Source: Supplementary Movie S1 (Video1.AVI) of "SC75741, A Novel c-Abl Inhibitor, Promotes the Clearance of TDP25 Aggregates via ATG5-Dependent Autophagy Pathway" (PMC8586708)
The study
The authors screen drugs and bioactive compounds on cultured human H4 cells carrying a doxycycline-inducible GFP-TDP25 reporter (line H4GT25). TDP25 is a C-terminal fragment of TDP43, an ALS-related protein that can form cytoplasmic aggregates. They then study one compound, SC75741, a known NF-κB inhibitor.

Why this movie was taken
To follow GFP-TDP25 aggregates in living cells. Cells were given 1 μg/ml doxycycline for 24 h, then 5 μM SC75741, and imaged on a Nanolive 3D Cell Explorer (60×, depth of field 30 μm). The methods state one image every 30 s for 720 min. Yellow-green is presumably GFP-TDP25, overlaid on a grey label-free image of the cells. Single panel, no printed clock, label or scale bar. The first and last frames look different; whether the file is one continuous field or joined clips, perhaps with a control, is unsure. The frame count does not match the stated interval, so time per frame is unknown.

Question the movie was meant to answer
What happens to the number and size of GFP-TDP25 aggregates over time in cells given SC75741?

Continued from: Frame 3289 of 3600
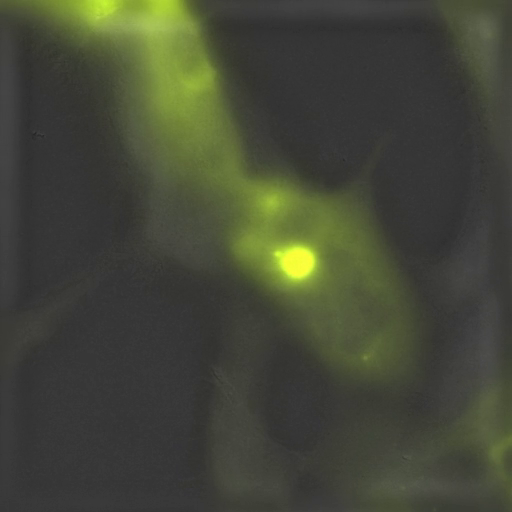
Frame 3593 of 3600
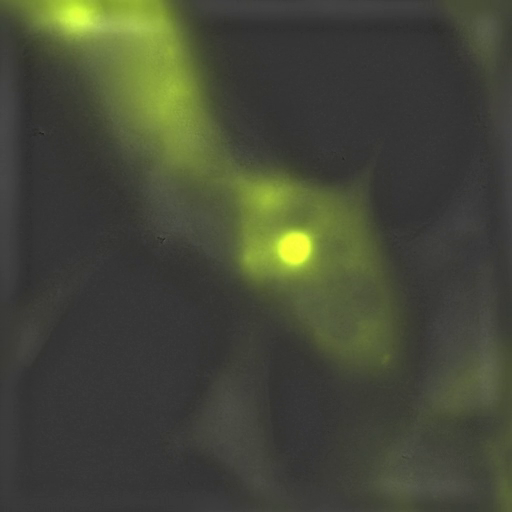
The lower cell lets the small GFP-TDP25 speck go from the side of its large inclusion and moves it out to the margin facing the gap. The speck separates early, drifts back almost to the inclusion's edge, then makes its largest outward step around the middle before it dims and broadens into a faint patch at the margin. Return and renewed separation again weaken stable capture, although whether this is the earlier mobile punctum is uncertain. Such back-and-forth movement fits diffusion or local flow as well as motor transport, and its fading could be depth change or dispersal.

The fine speck near the rear sharpens again before ending as a dim streak by the margin, so its earlier weakening was at least partly focus, not steady loss. The upper cell brings its inclusion back into view, still blurred.

The lower cell's inclusion moves slightly toward the upper cell early, then nearly stops, without gaining area. It is nevertheless clearly larger than at the start of the movie, by roughly half in area after allowing for its brighter surroundings. This deposit has therefore persisted, and probably grown, under SC75741. Loss of small puncta remains possible but unproven, and with no identifiable control, slowed growth cannot be judged either.

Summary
H4 cells make GFP-TDP25, which exists as diffuse protein, mobile puncta and compact inclusions. The balance should depend on synthesis, assembly and removal; in other cell lines TDP25 is cleared by the proteasome and can be routed to autophagy (PMC6098007). The clip behaves like about 864 original images blended into 3600 frames, which explains most simultaneous doublets. If it spans the stated 720 min, a frame is about 12 s; at one image per 30 s it would be about 7 s. I use frame numbers.

At frame 1, a nearly continuous cell layer holds many puncta and several large inclusions. The faintest specks go first: the central cell falls from about 25 distinct puncta to 17 by frame 105 and about 12 by 205. Near frame 465 its remaining lower-left puncta merge into a spot two to three times larger than each precursor, which lasts, with dips in focus, to about 1255. By 1369 that cell had lost its last distinct puncta, although one flickered back before 1601.

From about 809 to 3593, the lower cell moved small puncta around its inclusion, where contacts repeatedly reversed. The cell rounded by 3009 and its diffuse reporter brightened, probably through thickening. Its inclusion persisted and widened: area is nearly flat to about 681, then rises in stages, including a lasting gain near 2425, to about 1.5 times the start after correction for brighter surroundings (1.9 times uncorrected). Edge sharpness changes little, so defocus alone does not explain it, though saturation limits precision.

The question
The movie answers partly. Visible small puncta across the field fall from several dozen (frame 1) to a handful (1097) and almost none (3593). Fixed debris stays in focus through most of this loss, so focal drift of the stage is not the main cause. Coalescence contributes; removal, dispersal, cells thickening out of focus and exit from view could too, and puncta sometimes returned. The inclusion trackable throughout neither shrinks nor disappears and probably grows. Other inclusions leave view or blur, so the falling inclusion count is not clearance. The right-hand cell's inclusion, probably the later blurred aggregate, ends as a faint patch, leaving partial loss possible. Without an identifiable untreated control, the movie cannot show whether SC75741 causes the puncta loss or slows growth.

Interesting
1. Small aggregates repeatedly touch the large inclusion and separate (frames 913, 1177, 1913, 2275, 3289), yet the inclusion grows. It may enlarge mainly from diffuse protein or specks too small to see; in polyglutamine cells, diffusion of small aggregates drives most aggresome growth (PMC6322900). GFP-TDP25 inclusions in neurons are gel-like rather than liquid (PMC9171420), which could explain contact without quick fusion; a membrane or cytoskeletal cage is another possibility. I am moderately confident of reversible proximity and of growth, less of true contact. Fast volumetric imaging, photobleaching at unsaturated exposure and vimentin or p62 labels would test this.

2. The cell layer opens, with dark, cell-poor area rising from about a quarter of the field to over half (frames 1, 3593), and the lower cell rounds. The change is clear; its cause is not. NF-κB inhibition, aggregate stress, light damage or ordinary migration could reduce spreading. Vehicle, uninduced and unilluminated controls with adhesion and viability markers would separate these.

3. The right-hand and lower cells, apparently separate at frame 377, end within one smooth outline holding both aggregates (3009–3593). A dim, nucleus-like oval persists beside the smaller aggregate, apart from the lower cell's nucleus, so close overlap is likelier than fusion, in which my confidence is low. Membrane and nuclear labels, or mixing two differently labelled populations, would decide.

